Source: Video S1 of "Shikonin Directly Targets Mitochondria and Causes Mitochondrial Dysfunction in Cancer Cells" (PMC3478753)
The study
The authors treat human cancer cell lines with shikonin, a plant naphthoquinone used in traditional Chinese medicine, and test how it acts on cells. Shikonin is itself fluorescent, so its uptake and distribution can be followed in living cells without a label.

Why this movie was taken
It is a live confocal recording of the drug and the microtubule cytoskeleton together. The cells are human osteosarcoma U2OS cells stably expressing GFP-alpha-tubulin, treated with 25 µM shikonin. Green is GFP-alpha-tubulin (488 nm excitation, detected at 500–549 nm); red is the signal detected for shikonin's own fluorescence (561 nm excitation, detected at 680–780 nm). Single panel, both channels overlaid, 40x oil objective. There are 33 frames; the printed clock runs from 0 to 13 min 17 s, so about 25 s per frame on average. The exact moment of drug addition relative to the clock is not stated. Scale bar 25 µm.

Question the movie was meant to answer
Where does shikonin signal appear in the cells over time, and does the tubulin network change or stay the same during treatment?

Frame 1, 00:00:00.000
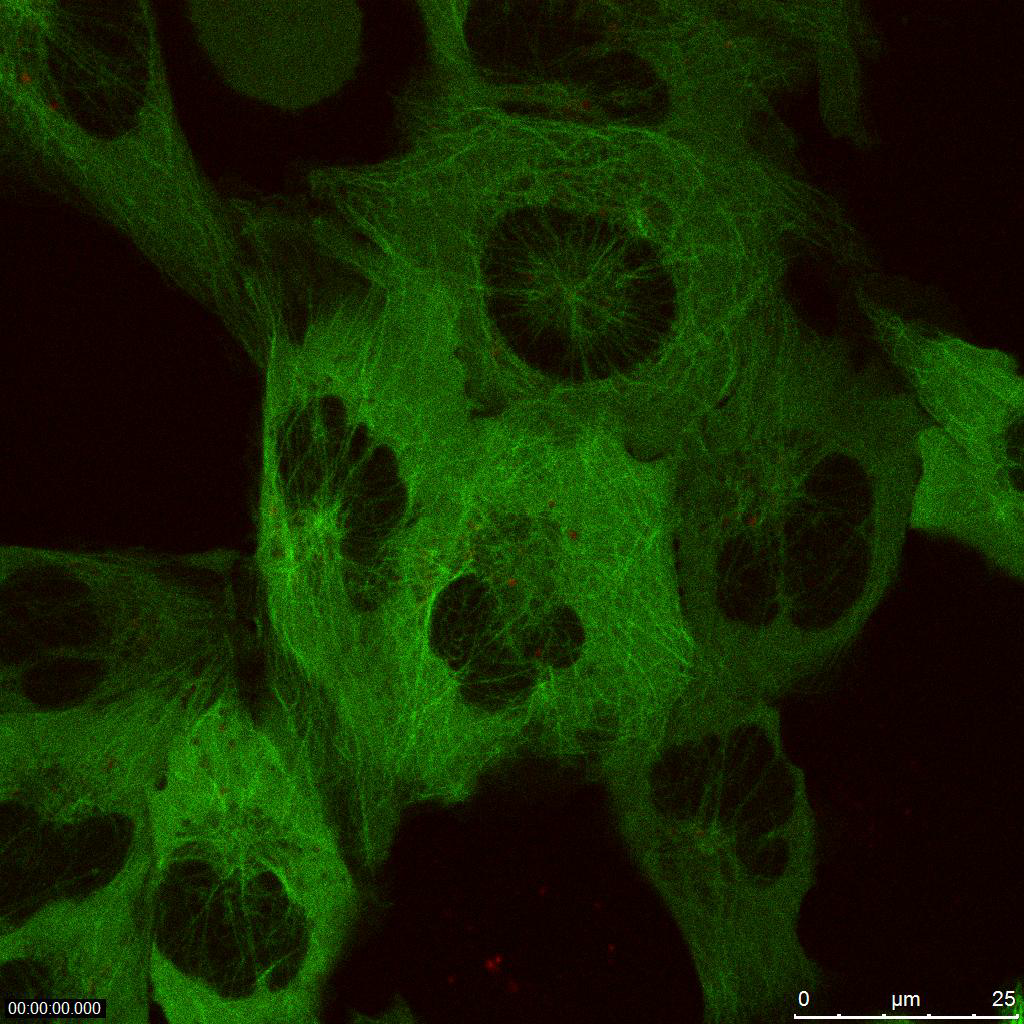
These osteosarcoma cells hold their shape and route their organelles along microtubules, polymers of α/β-tubulin that in most animal cells grow from the centrosome and keep switching between growth and shrinkage. GFP-α-tubulin enters both polymer and free dimer, so the fine filaments report the network and the diffuse haze between them is largely unpolymerised tubulin plus out-of-focus signal. Shikonin is a small lipophilic naphthoquinone that should cross membranes without a transporter, and its own fluorescence shows where it accumulates. The experiment asks where it goes, and whether microtubules suffer as it arrives.

At clock zero the network is intact. Nearly all cells are spread and in interphase, with filaments reaching the periphery. Nuclei exclude tubulin and appear as dark, often lobed areas; filaments crossing them probably lie just above or below. In the upper central cell, microtubules radiate from a focus over the nucleus, consistent with a centrosomal aster. One rounded cell at the top edge shows only diffuse tubulin and no spindle, so its state is unclear.

Shikonin-channel signal is limited to sparse puncta, some beside nuclei and some in cell-free space. The former could be early drug in vesicles or lysosomal autofluorescence, the latter drug aggregates or debris. Substantial uptake is not yet evident.

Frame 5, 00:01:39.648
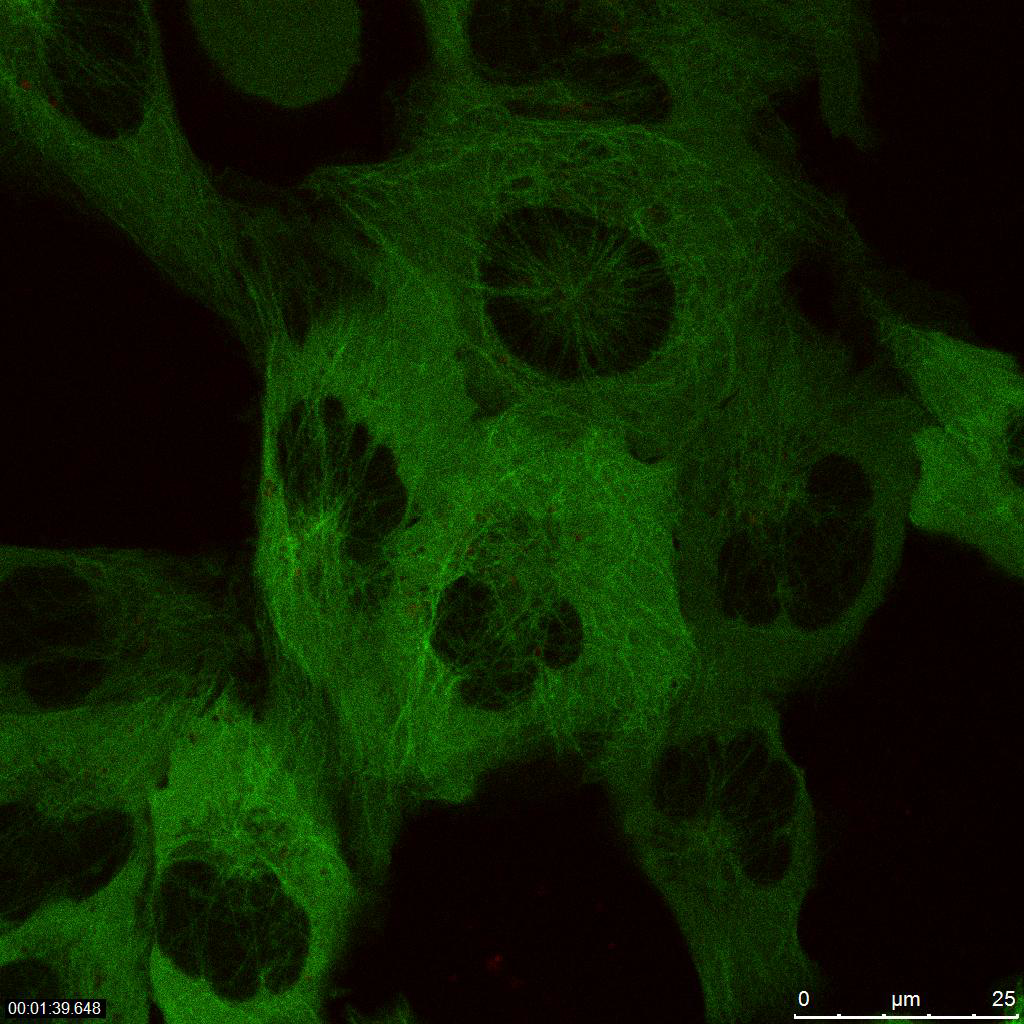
The microtubule network is turning over but not coming apart. Filaments around the lobed nucleus of the central cell and across the upper nucleus change course from scan to scan, while the radial focus over the upper nucleus and the one beside the left-hand nucleus both persist. In other cultured cells, interphase microtubules grow several micrometres in the roughly 25 s between scans, so ordinary dynamic instability, sliding and bending could produce this reshuffling.

GFP-α-tubulin dims by about a fifth in the spread cells, in filaments and haze together, so filaments keep nearly the same contrast; net depolymerisation should instead weaken filaments while feeding the haze. Bleaching could cause this, but the filament-free rounded cell dims only about 5%, so a slight focus drift out of the thin cells may add to it. Cell outlines hold, so there is no sign of contraction.

Shikonin-channel signal has not risen in cytoplasm or nuclei. Several puncta, including one by a lobe of the central nucleus, stay nearly in place, suggesting confined vesicles, and they fade rather than brighten. This leans toward pre-existing autofluorescence, though slow-loading drug remains possible.

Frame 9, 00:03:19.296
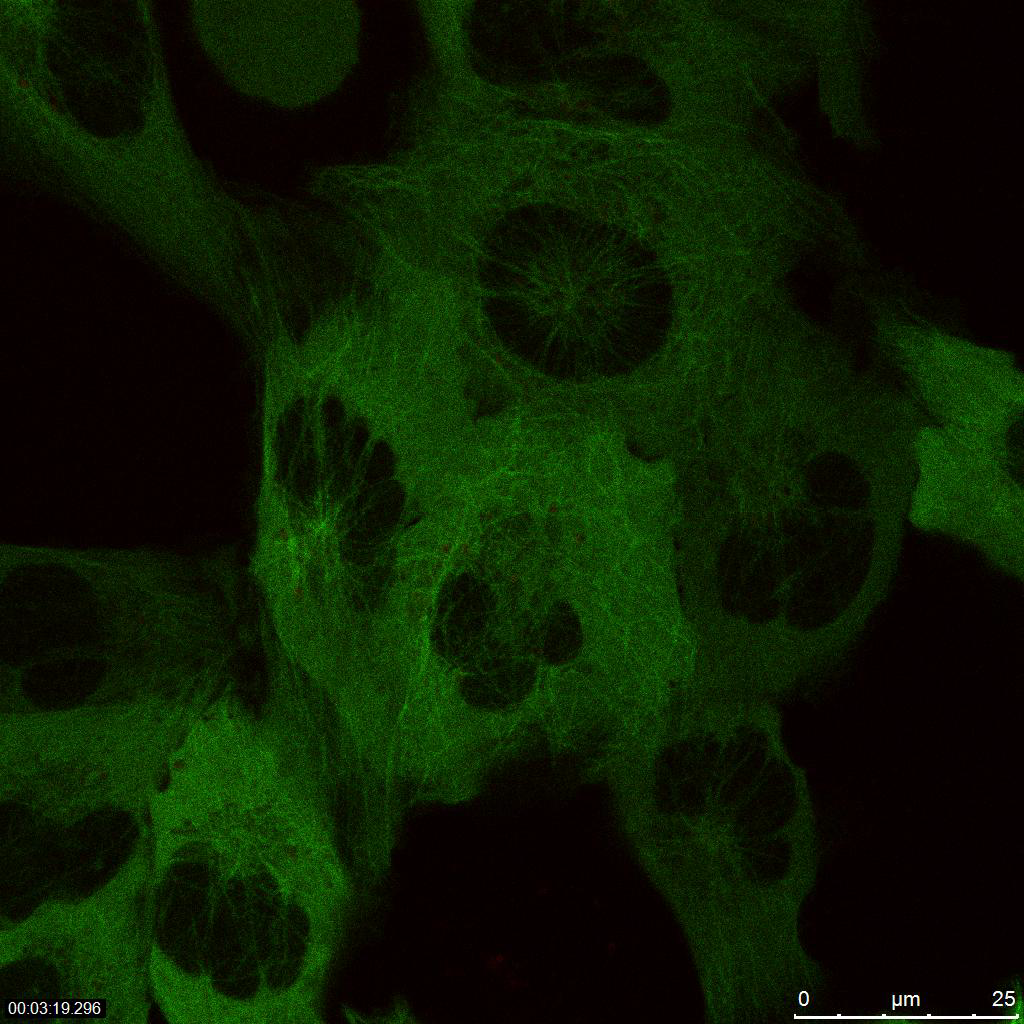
The cells keep a working interphase array, with no sign that microtubules are coming apart. The astral focus over the upper nucleus and the one beside the left-hand nucleus still anchor radiating filaments, while individual filaments across the lobed nuclei change course. The bundle flanking the central nucleus looks thinner, but filaments across the spread cells keep their contrast against a haze that dims with them, so this is probably local remodelling or slight focus drift rather than tubulin loss. The filament-free rounded cell does not dim over these 100 s, so bleaching alone does not explain the fall. Cell margins remain largely in place.

Shikonin-channel signal still has not spread through cytoplasm or nuclei. Several perinuclear puncta in the central and left-hand cells sit in small tubulin-poor spots, as membrane-bound organelles would, probably lysosomes or endosomes. Two in the central cell hold position, whereas others beside its nucleus appear rearranged between scans, possibly by motor transport along microtubules. The puncta are therefore less uniformly confined than I suggested, and their signal could still be autofluorescence or trapped drug.

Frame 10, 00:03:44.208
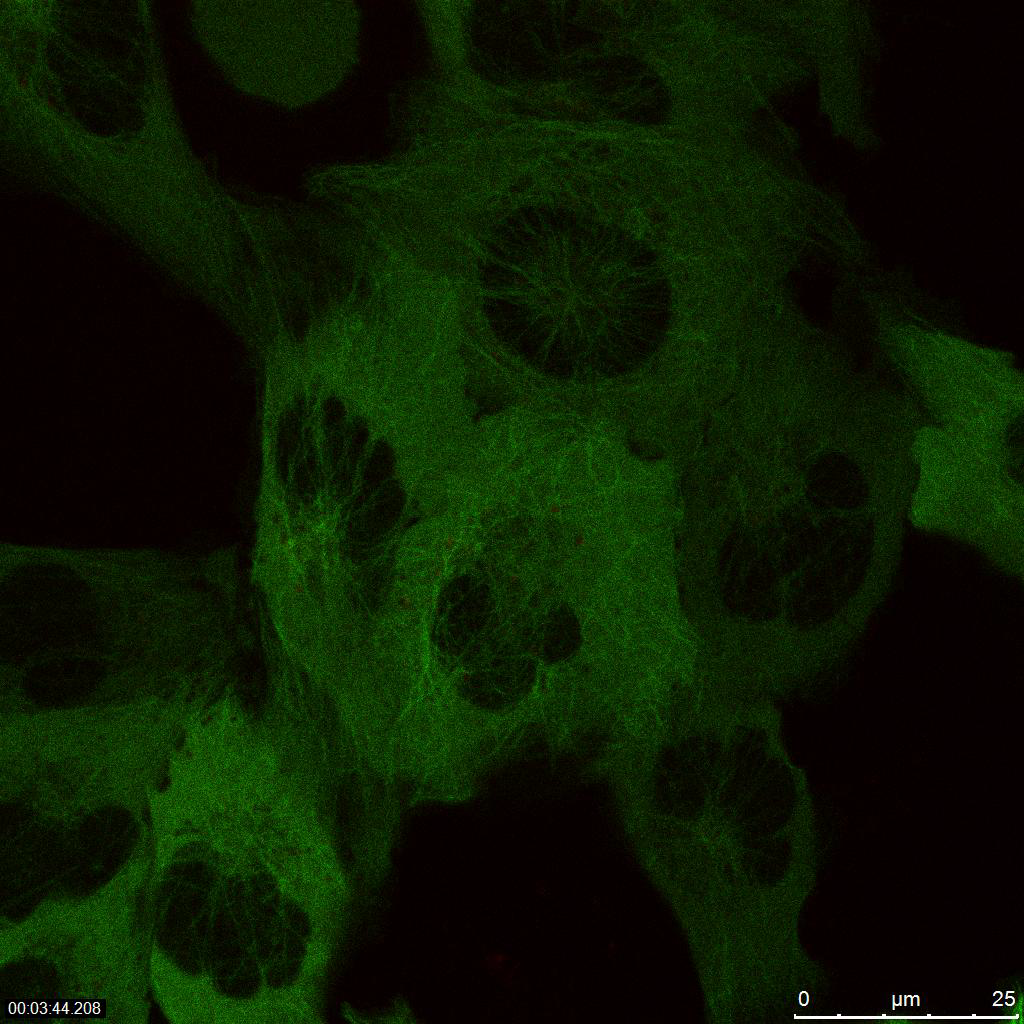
The microtubule arrays remain assembled, and the filaments still rearrange around fixed organising foci. Beside the central nucleus, the bundle that had looked thinner is distinct again and splays into finer filaments at its lower end, while fibres crossing the upper nucleus look crisper. Filaments thus stand out at least as well against the haze, whereas depolymerisation should do the reverse. The astral array beside the right-hand lobed nucleus has become less distinct, but because other arrays sharpened, a small focus shift or local remodelling is likelier than drug-induced loss.

Shikonin-channel signal still does not fill cytoplasm or nuclei. Two puncta above the central nucleus hold position, as do those near the left-hand focus, while the group between the two nuclei has rearranged by perhaps a few micrometres. That distance is within reach of motor-driven vesicles in 25 s, although vesicles entering and leaving the optical section could look similar.

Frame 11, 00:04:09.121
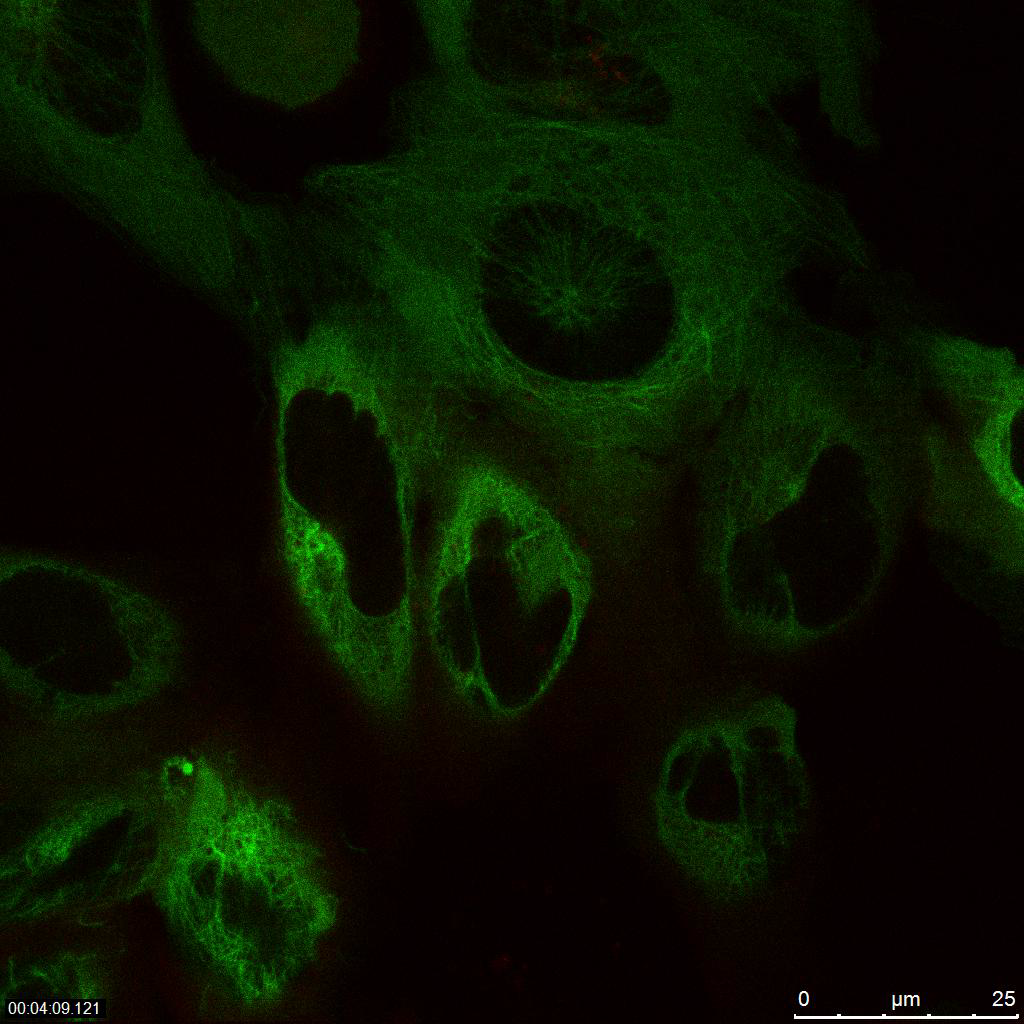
The abrupt change most likely reflects the optical section jumping upward through living cells, rather than cells retracting or microtubules collapsing. The thin lamellae of the central and lower cells vanish within one scan, leaving tubulin-rich cytoplasm hugging nuclei that stay in place and now look hollow, as a plane through mid-nucleus would show. The upper cell keeps its margin and radial array, probably because it was scanned before the jump. Adding the drug could have disturbed focus, but that is a guess. Filaments formerly crossing the lobed nuclei probably ran beneath them, and thin tubulin-containing strands now mark their clefts.

Microtubules remain assembled: the lower-left cell shows a dense, curly perinuclear mesh, and beside it stands a small tubulin-rich ring, probably a protrusion on its upper side. Their brightness cannot be read as new polymer because a different depth is sampled.

Shikonin has not detectably entered yet. Its channel shows only a faint signal over the central and lower cells, no stronger than 25 s earlier, and the GFP-negative cells stay as dark as cell-free space. The beaded cluster that appears at the top lobed nucleus lies where that channel had itself lost the thin lamellae, so it is probably pre-existing autofluorescent organelles at a higher level.

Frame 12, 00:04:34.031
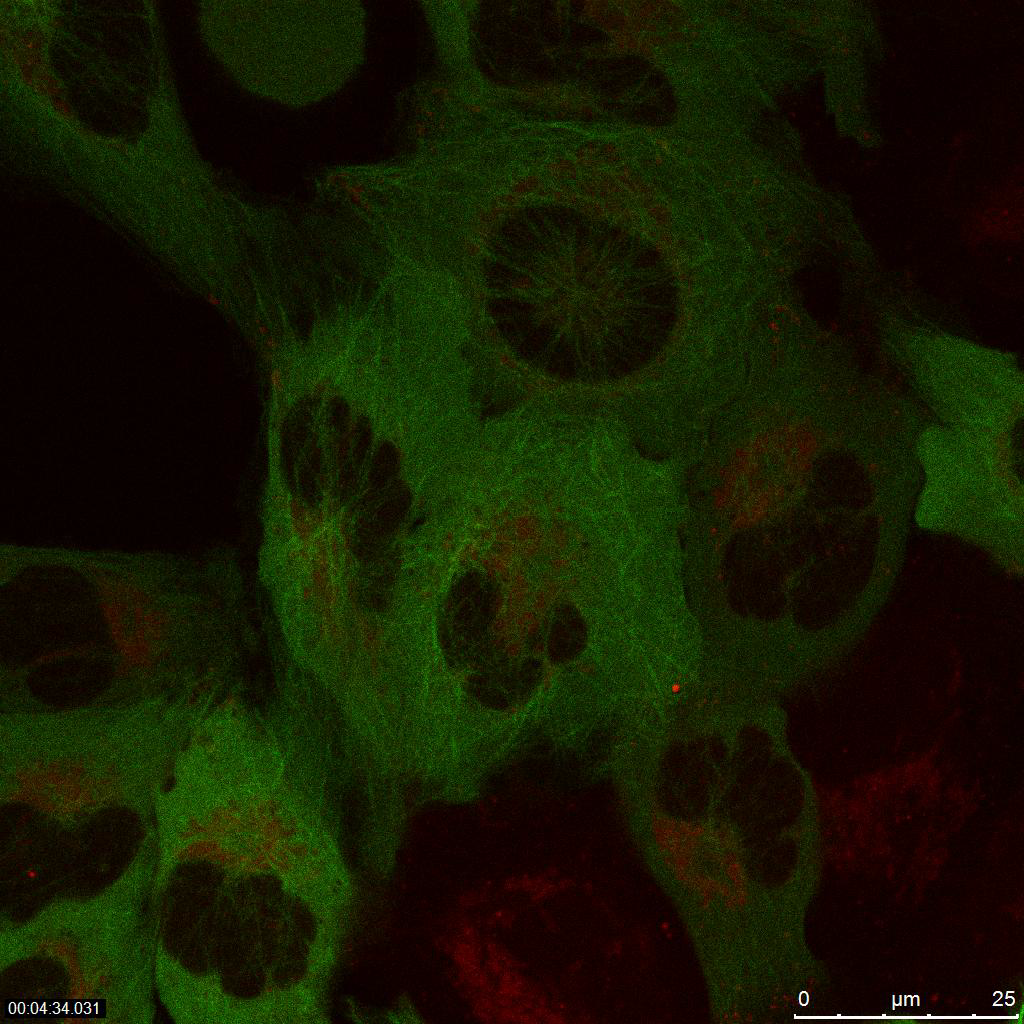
Shikonin has very probably entered the cells and is collecting in cytoplasmic membranes. Within about 25 s its signal appears beside nearly every nucleus and in the clefts between nuclear lobes, as granular, partly thread-like patches, while nuclei gain a weaker signal, a little under half as much. Near-simultaneous loading fits passive entry of a lipophilic molecule and suggests addition around the focus jump. Mitochondria are a good candidate, though ER, Golgi or endosomes could also cluster here.

Cells without detectable GFP-tubulin show the same pattern, ruling out GFP bleed-through as its source. They also correct my first note: some puncta I placed in cell-free space probably lay in these unlabelled cells.

The lamellae are back at their former margins, confirming that the previous change was focal. Microtubules remain assembled, with filaments again crossing the nuclei and the upper aster still radiating. Filaments in the lamellae stand out against the haze about as well as before the jump, so the first drug to arrive has not visibly cost the cells polymer.

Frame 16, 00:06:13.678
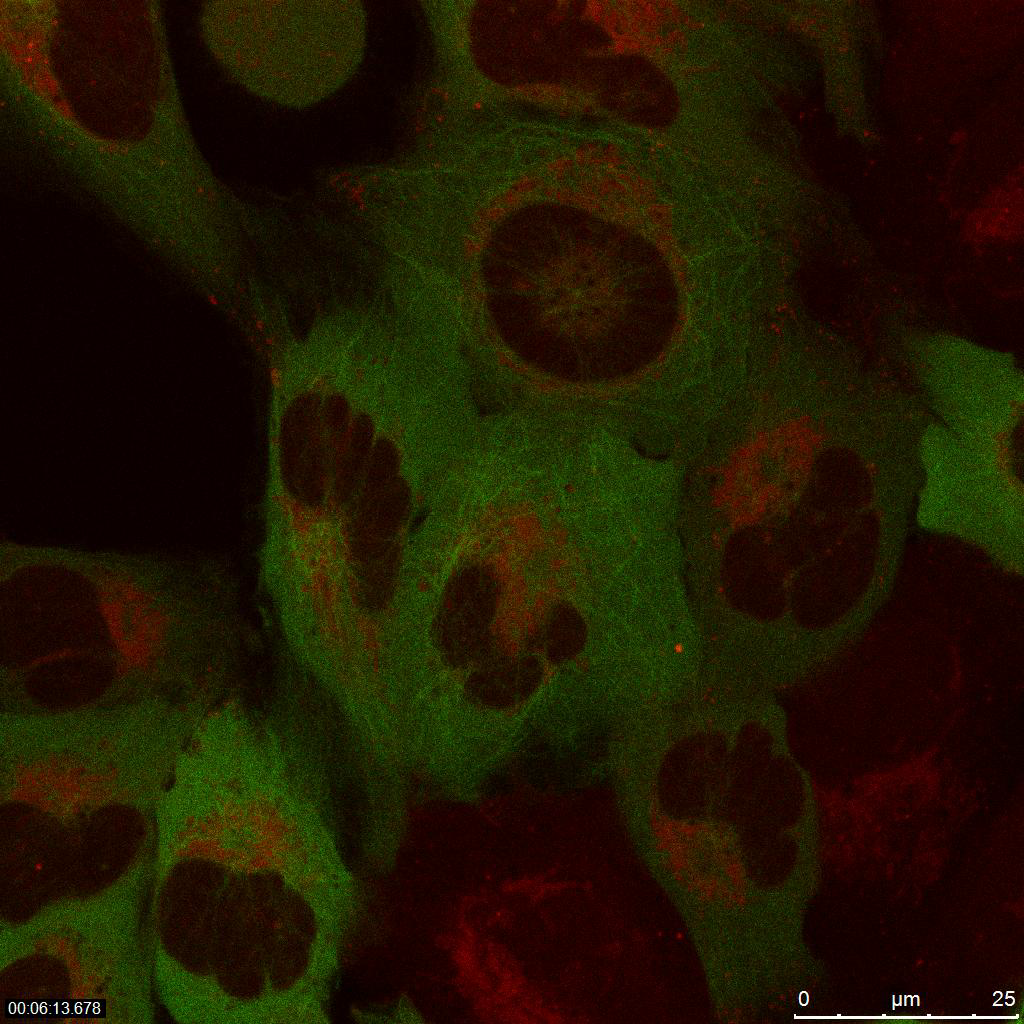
Shikonin is still accumulating throughout the cells, most visibly in the cytoplasmic membranes beside the nuclei. The granular patches brighten steadily over these 100 s, nuclei follow with a weaker, even signal at about 40% of the patches above background, and the GFP-negative cells fill too. The rounded cell, where no patch is resolved, gains about as much as the patches. The cell-free gap brightens only slightly, so this is not a general background rise. Some drug has probably entered nuclei, though out-of-focus cytoplasm above and below them could contribute. The contrast suggests that shikonin permeates the whole cell but partitions into, or is retained by, membranes.

Below the left-hand microtubule focus, shikonin-bearing streaks lie parallel to the filaments, and in the right-hand cell they surround a paler centre. That fits mitochondria or ER arranged along microtubules, but does not identify them.

The upper aster and the central bundle persist, so the network has not collapsed. Filaments over nuclei have faded and nuclear edges have sharpened, suggesting a slightly higher focal plane. In the cytoplasm, filaments keep nearly the same contrast against haze, so two minutes of visible drug have brought no clear loss of polymer.

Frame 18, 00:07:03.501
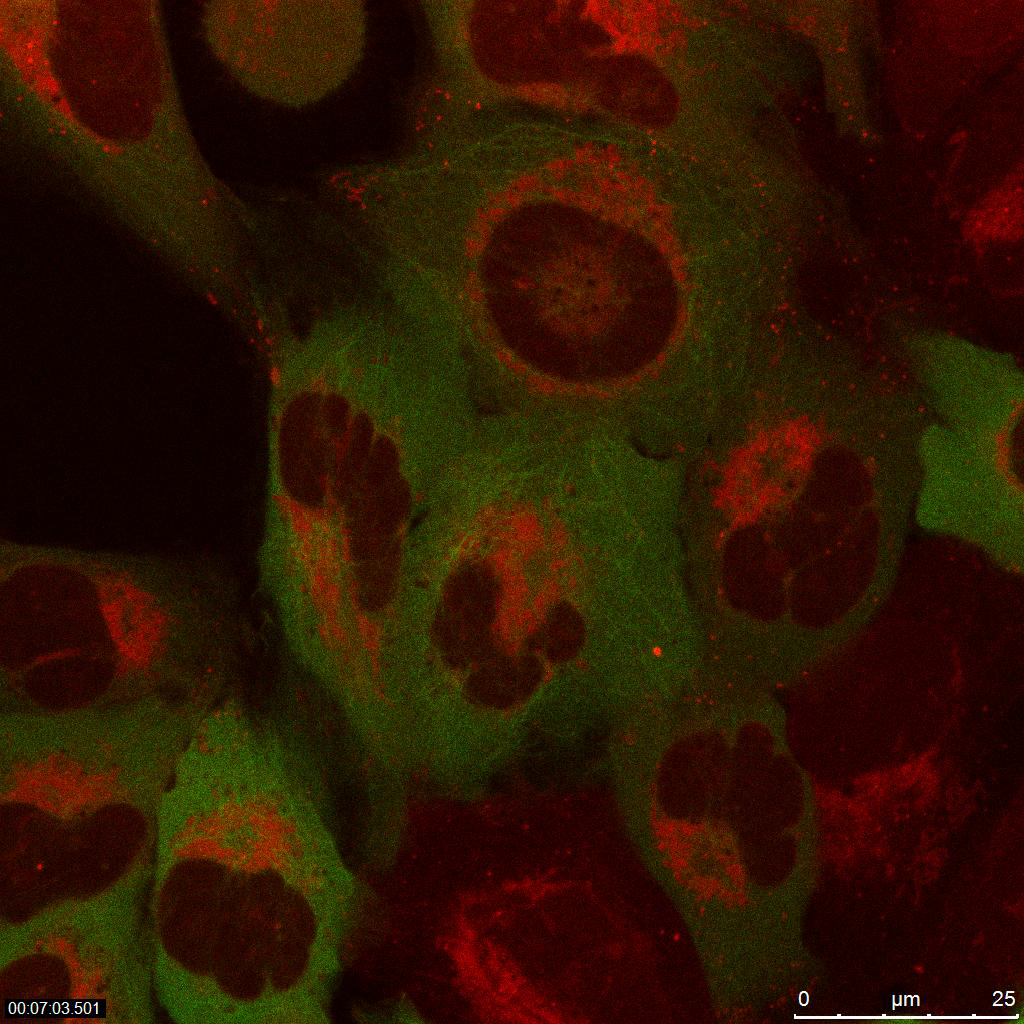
Shikonin keeps loading into the cytoplasm with no plateau yet. Its signal climbs by roughly half across both scans in the juxtanuclear patches and now forms a nearly continuous granular collar around the upper nucleus. Small puncta also become clearer toward the cell margins, perhaps endosomes or lysosomes taking up drug, or isolated mitochondria. Nuclei brighten in step but remain well below these organelles, so retention is still strongest in cytoplasmic membranes. One bright punctum in the central cell stays put for the first scan, then shifts about 2 µm in the next, a pause-and-run step that fits motor transport, so tracks may still work there.

Microtubules are harder to judge. The rays over the upper nucleus fade into a diffuse patch dotted with tiny dark spots, probably vesicles, while nuclear outlines barely change. Filaments persist along that cell's upper margin and near the central nucleus. Quenching of GFP by shikonin, a pigment absorbing green light, is an unlikely reason: the rounded cell has taken up several times more drug than at first entry yet its GFP-tubulin has not fallen. Partial depolymerisation is therefore a serious possibility, alongside a small rise of the section above the aster.

